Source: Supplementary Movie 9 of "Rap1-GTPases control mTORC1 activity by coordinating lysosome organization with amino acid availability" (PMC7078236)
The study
The authors use human cell lines to ask how the small GTPases Rap1A and Rap1B, amino acid supply and the actin cytoskeleton relate to the arrangement and amount of lysosomes, and to the activity of the growth kinase mTORC1.

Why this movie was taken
It belongs to a pair comparing live cells given solvent (DMSO) with cells given the actin polymerisation inhibitor latrunculin A (0.1 µM, 30 min). This one is most likely the DMSO control, judging by movie order and the arrowheads; its own description is cut off in the text available. U2OS cells stably express LAMP1-mCherry (red, lysosomes) and also LifeAct-EGFP (green, F-actin). It is a single panel showing part of a cell in one confocal plane. The printed clock runs from 0 to 30 s over 31 frames, about 1 s apart. Scale bar 1 µm; the bar and four white arrowheads, added by the authors, are seen in the first frame and are absent from the last.

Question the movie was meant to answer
How do F-actin and lysosomes behave relative to each other over time in a living cell?

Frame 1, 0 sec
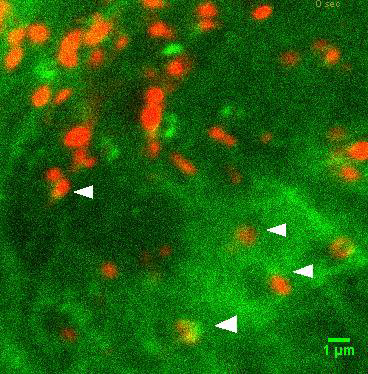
Lysosomes in this living U2OS cell share the cytoplasm with an actin network that could hold, push or confine them. LAMP1-mCherry marks the membranes of lysosomes and late endosomes, where mTORC1 is switched on when amino acids are plentiful. From other work, microtubule motors carry these organelles over long distances, while actin can assemble on or beside their membranes to anchor them, propel them briefly or help divide them. The movie asks whether actin stays with individual lysosomes over 30 s, probably as the untreated reference for latrunculin, which sequesters actin monomers.

At time zero, lysosomes are numerous, mostly about 0.5–1 µm across, and crowded on one side of the region, where several touch in short chains; that may be the perinuclear side, but no nucleus can be identified with confidence. Elsewhere they are scattered singly. LifeAct shows a diffuse actin meshwork, which includes some probe on monomers, a denser area with a bundle-like band, and compact patches beside some lysosomes. At two of the four marked lysosomes, the lowest one and one in a crowded pair, LifeAct overlaps or caps part of the LAMP1 signal, suggesting local actin contact. The other two sit in LifeAct-poor spots of the dense meshwork, so actin surrounds them rather than coating them. Overlap in one optical plane could also be actin lying just above or below, so lasting association or joint movement would be stronger evidence.

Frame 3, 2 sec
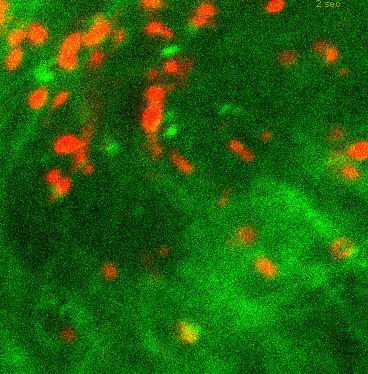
Lysosomes are splitting into mobile and held populations: a few make short directed runs while most neighbours stay within a fraction of a micrometre. A paired or elongated lysosome beyond the crowded side slides about 1 µm along its own long axis in two seconds, and a small, dim vesicle nearby covers a similar distance. Runs at roughly 0.5 µm/s fit microtubule motors, probably kinesin or dynein; in another cell line directed lysosome runs have median speeds near 0.6 µm/s (PMC3908945). No microtubules are labelled here.

One marked lysosome also moves about 1 µm through the actin-rich zone, so this meshwork does not trap every lysosome. LifeAct lies mainly at its leading side, with no trailing comet, giving little support for actin propulsion. The two other marked lysosomes in this zone barely move, and the lower one keeps its LifeAct overlap, compatible with tethering but not proof of it.

In the crowded group, a large lysosome shifts and tapers toward its smaller neighbours, perhaps under tension from a contact. Actin patches beside the chains persist but change shape.

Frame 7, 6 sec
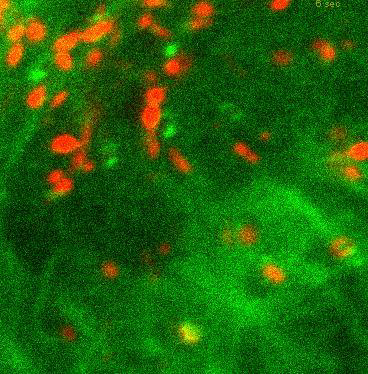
Lysosome transport is stop-and-go, and it can back up. The marked lysosome that crossed part of the actin-rich zone steps back about 0.4 µm along its own path in the first second, then rests; the elongated runner beyond the crowd now only creeps. The dim vesicle also waits for two to three seconds, then disappears from its resting place as a dim LAMP1 body appears beside the upper marked lysosome, about 1 µm away; probably the same vesicle dashed there and docked. Pauses and a reversal fit opposing motors, motor detachment or an elastic tether. No LifeAct build-up marks the stops, so actin capture is unproven.

In the crowd, touching lysosomes pull into clearer lobes. One curved body becomes two-lobed, and an elongated pair draws out into a round body and a thinner partner. This could be fission, or two docked lysosomes shifting apart.

LifeAct patches beside the central chain persist next to a lysosome's flank, not clearly at its waist, while another patch away from lysosomes reshapes within seconds. The lower marked lysosome hardly moves and keeps its LifeAct overlap, strengthening the case for lasting association.

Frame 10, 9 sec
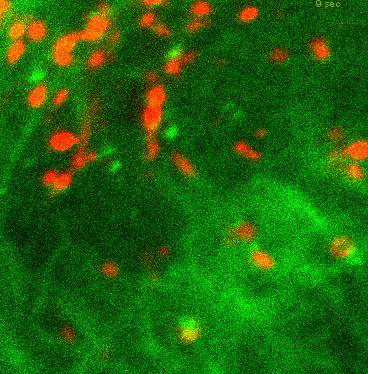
Lysosome transport restarts at different moments in different organelles, so each seems to be regulated locally rather than swept along by a shared cytoplasmic flow. A bright lysosome at the region's upper edge sits still for a second, then runs about 1.5 µm in two seconds toward the crowd, back the way it had come at the start, with no LifeAct comet behind it. That speed, near 0.8 µm/s, and the change of direction fit opposing microtubule motors. The marked lysosome in the actin-rich zone resumes too, moving about 0.8 µm in two seconds toward its marked neighbour, then stops again; its earlier pause was therefore reversible.

The lower marked lysosome stays put while its LifeAct goes from broad overlap to a patch capping one side. The actin remains adjacent but is not fixed over the organelle, probably rolling, remodelling or shifting relative to it.

In the crowd, lobed bodies pivot and necks thin, but none clearly separates. In the lower chain a slender LAMP1 lobe swings toward the nearer of two LifeAct patches and comes close to it by the end. The central chain's LifeAct patch remains at its flank, so actin-assisted fission is still only a possibility.

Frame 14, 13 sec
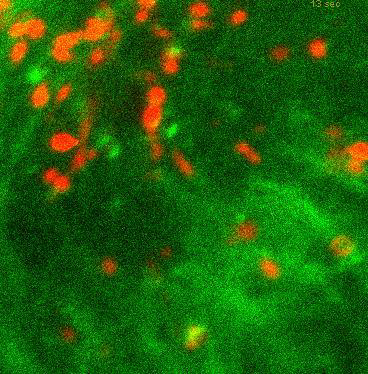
Actin and lysosomes are behaving as linked but separable structures. The lower marked lysosome and its LifeAct cap shift a short way together while the cap swings around its side, the best sign so far of physical attachment rather than chance overlap, though slight rolling or refocusing could contribute. Its LAMP1 signal becomes two-lobed under the cap by the end. In the crowd, a lysosome's slender side lobe folds back against a neighbouring LifeAct patch, and the two then overlap for the remaining seconds. Motor forces or actin pulling could do this.

Other actin is less bound: two LifeAct patches beside the lower chain move together by roughly half a micrometre, keeping their spacing, while the LAMP1 lobe that had come near them falls behind. They may sit on unlabelled vesicles.

Transport stays intermittent and reversible. The mobile marked lysosome steps back about 0.4 µm from its dim neighbour within a second, then rests; one near the upper edge shifts on by most of a micrometre, then partly reverses, compatible with opposing motors or tether recoil. Chains remain joined, with no completed fission.

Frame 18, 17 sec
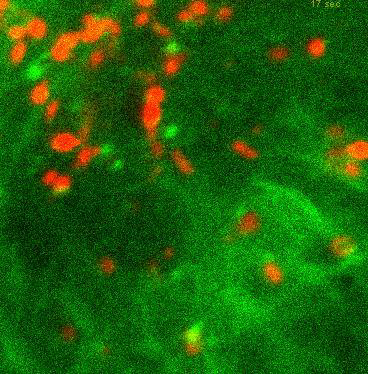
Actin contacts now look unequal, some lasting and others brief. The lower marked lysosome keeps its LifeAct cap over one of its two lobes, with a small extension pointing away from the LAMP1 membrane. The lysosome travels only a few tenths of a micrometre, so this fits a tether better than propulsion. The upper marked lysosome, which excludes LifeAct from its own outline, creeps about 0.4 µm with a small LifeAct spot staying at its rim. In the upper part of the central chain, by contrast, the lobe that overlapped LifeAct swings aside and a gap opens, so that contact was transient. One of the two drifting patches meets the tip of a lysosome in the lower chain, which now extends a slender point toward it; chance meeting and active pulling both remain possible.

A small lysosome slips along the flank of a larger one, covering most of its path in the first second without a LifeAct tail, again motor-like. Beside the actin band, two touching lysosomes begin to part again. They were already distinct before they met, so this is undocking after a touch rather than division.

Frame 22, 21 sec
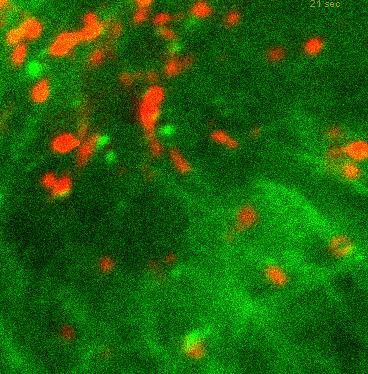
Two kinds of link are being tested here, and one gives way. Near the upper edge, a small lysosome leaves its bright partner and moves about a micrometre away, a clean separation, though undocking and fission would look alike. In the central chain the opposite happens: the waist between two lobes fills in, weakening the case for division there, although tilting or overlap could hide it.

The small lysosome that had slipped along its neighbour's flank now runs past the tapered one in the lower crowd in about three seconds, emerges on its far side, then disappears, probably by changing plane or joining the pair below. The elongated runner restarts only in the final second, sliding nearly 1 µm along its axis back over its first path, toward the crowd. Such a reversal on one line fits kinesin and dynein taking turns. Neither runner has a LifeAct tail, again favouring motors.

The LifeAct patch at the lower chain's pointed lysosome stays there as patch and tip shift together, and it brightens by nearly half, so actin is probably assembling at a lasting contact. The lower marked lysosome keeps its cap, now spread as a crescent, while the marked pair in the crowd gathers its LifeAct into a more compact patch at its flank.

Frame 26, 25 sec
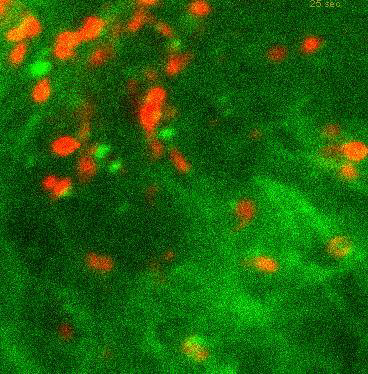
A lysosome in the lower chain appears to part at an actin contact, the first good candidate for fission. Its stretched body reaches to the brightened LifeAct patch until 24 s; by 25 s the main body has rounded up a little way off, while a small, dimmer LAMP1 piece remains at the patch. Release of tension after scission would look like this, but two docked organelles separating, or a neighbouring tubule in the same plane, would too. In other U2OS cells actin gathers at lysosomes just before they divide (PMC11245118).

Elsewhere lysosomes deliver themselves to one another in fast runs. The elongated runner covers about 2 µm in two seconds, near 1 µm/s, then brakes against the central chain, where it dims as it slides over or under it. The chain's LifeAct patch was already beside the arrival point, so it could help catch the newcomer without having driven it. A small lysosome also emerges below the lower-crowd pair and reaches a solitary lysosome within about three seconds; it may be the one I lost earlier. Both arrivals could be docking, but no fusion is shown.

The lower marked lysosome's LifeAct cap weakens while its LAMP1 signal lengthens; actin disassembly, rolling or a focus shift could explain this.

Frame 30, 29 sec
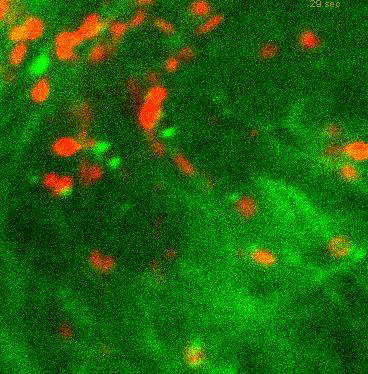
Contacts keep breaking and re-forming, and one break leads straight into transport. Near the upper edge, a bright lysosome draws away from its dimmer partner while an elongated LAMP1 body emerges beside them, close to a fading LifeAct patch that stays behind. It slides almost 2 µm in three seconds, to the flank of a round lysosome, without a LifeAct tail. Motor pulling on a fission product or an undocked neighbour would both fit. In the upper crowd, LAMP1 membrane draws into a line about 2 µm long, then beads, either a tubule or lysosomes aligned end to end.

In the actin-rich zone, the upper marked lysosome extends a thin LAMP1 tail, then rounds up within a second or so. Its LifeAct spot sits on another side, so a motor pulling the membrane out and then letting go is more likely than actin pushing. The mobile marked lysosome makes another forward run of about 0.8 µm in three seconds, then edges back.

The lower marked lysosome rounds up, but its LifeAct cap keeps fading although LAMP1 brightens, which argues for actin loss or rolling rather than lost focus. In the lower chain the small LAMP1 piece stands clear of the rounded body; it stays by its LifeAct patch and now meets the tapered lysosome's tip.

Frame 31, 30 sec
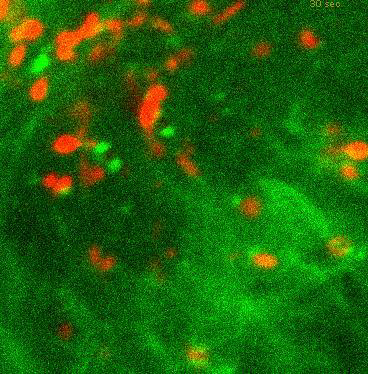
Motor-like transport continues in one lysosome while most neighbours stay put, so the mobile and held populations coexist to the end. The elongated LAMP1 body near the upper edge slides on past the round lysosome and away from the crowd, about 1 µm in one second, stretching along its path without a LifeAct tail. It was passing by rather than docking, and its stretching fits a motor pulling one end.

The thin LAMP1 link at the tapered lysosome's tip still meets its LifeAct patch, the central chain keeps its own, and the upper marked lysosome still carries a LifeAct spot at its rim, so these contacts survive this interval. The lower marked lysosome flattens and its cap dims again, to its weakest so far. LAMP1 dims too this time, so focus may contribute, but the steady decline before it makes turnover of that actin, or rolling out of plane, likely. Farther down, a two-lobed pair opens into a V but stays joined. Overall, actin looks like a selective, changeable contact rather than the engine of long runs.

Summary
Lysosomes in this cell mostly stay local, while a few make fast, intermittent and reversible runs through a persistent actin meshwork. One elongated lysosome slid about 1 µm in the first two seconds, paused, then from 20 s ran back over the same line to the central chain, covering about 2 µm between 21 and 23 s. A marked lysosome shuttled back and forth in the actin-rich zone in steps of 0.4–1 µm, and another body stretched along its path near the upper edge (26–30 s). These speeds, pauses and reversals fit opposing microtubule motors, which are unlabelled, and none of the runs showed a LifeAct tail.

Actin contacts differed in lifetime. The marked pair in the crowd has LifeAct throughout, but the patch shifts around its flank and becomes more compact and brighter. The lower marked lysosome crept about 1 µm over 30 s with its LifeAct, which changed from overlap to cap and faded after about 20 s. The upper marked lysosome excluded LifeAct but moved about 1 µm with a LifeAct spot at its rim from 13 to 28 s. In the central chain, a lobe's contact ended by 17 s. In the lower chain, a patch brightened as a lysosome stretched to it, and at 25 s that lysosome seemed to part there. Neither fusion nor fission was proven.

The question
The movie answers it partly. Lysosomes and F-actin associate selectively and changeably: some contacts last most of the 30 s, others only seconds, and fast runs occur without visible actin tails. The best evidence for attachment is LifeAct travelling with the lower and upper marked lysosomes, the crowded pair's persistent patch, and the lower-chain patch that shifts with a LAMP1 tip (17–24 s). Clocks 0–6 and 20–25 s show transport that actin does not visibly drive. A single confocal plane cannot establish physical contact, since actin just above or below would overlap too. In the paired movie, most likely the latrunculin cell, compact LifeAct patches are rare while thick fibres remain, but that is one dimmer cell. Whether actin restrains lysosomes needs many cells of each kind; nothing here reports Rap1 or mTORC1 activity.

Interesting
A lower-chain lysosome stretches to a LifeAct patch whose brightness nearly doubles between 8 and 21 s; at 24–25 s the body rounds up and a small LAMP1 piece stays at the patch. This may be actin-linked fission: in U2OS cells, actin at contacts with the endoplasmic reticulum marks lysosome fission sites and latrunculin B reduces fission (PMC11245118). I am fairly sure of the separation in this plane, unsure that it was one organelle. Test with a lumen dye, an endoplasmic reticulum marker and faster z-stacks.

Several compact LifeAct patches lie beside lysosomes but not on LAMP1 membrane. One in the upper crowd condenses and brightens modestly, while another at the top of the central chain loses more than half its signal. They may coat early or recycling endosomes, where WASH and Arp2/3 build actin in other cells (PMC3380866). Persistence is clear, identity is a guess. Test with VPS35 or WASH-complex markers and an Arp2/3 inhibitor.

A ring-like LAMP1 body beside the actin band keeps LifeAct along one side and moves less than 0.2 µm overall. It may be an enlarged endolysosome held by cortical actin. I am fairly sure of the association in this plane, unsure of tethering. Test with z-stacks, loaded dextran and acute latrunculin.

A solitary lysosome is joined by another around 25 s, and the pair opens into a V by 30 s yet stays connected. This could be flexible docking, perhaps before content exchange. I am moderately sure of the connection, not of its nature. Test with two-dye lumen mixing and longer, faster imaging.

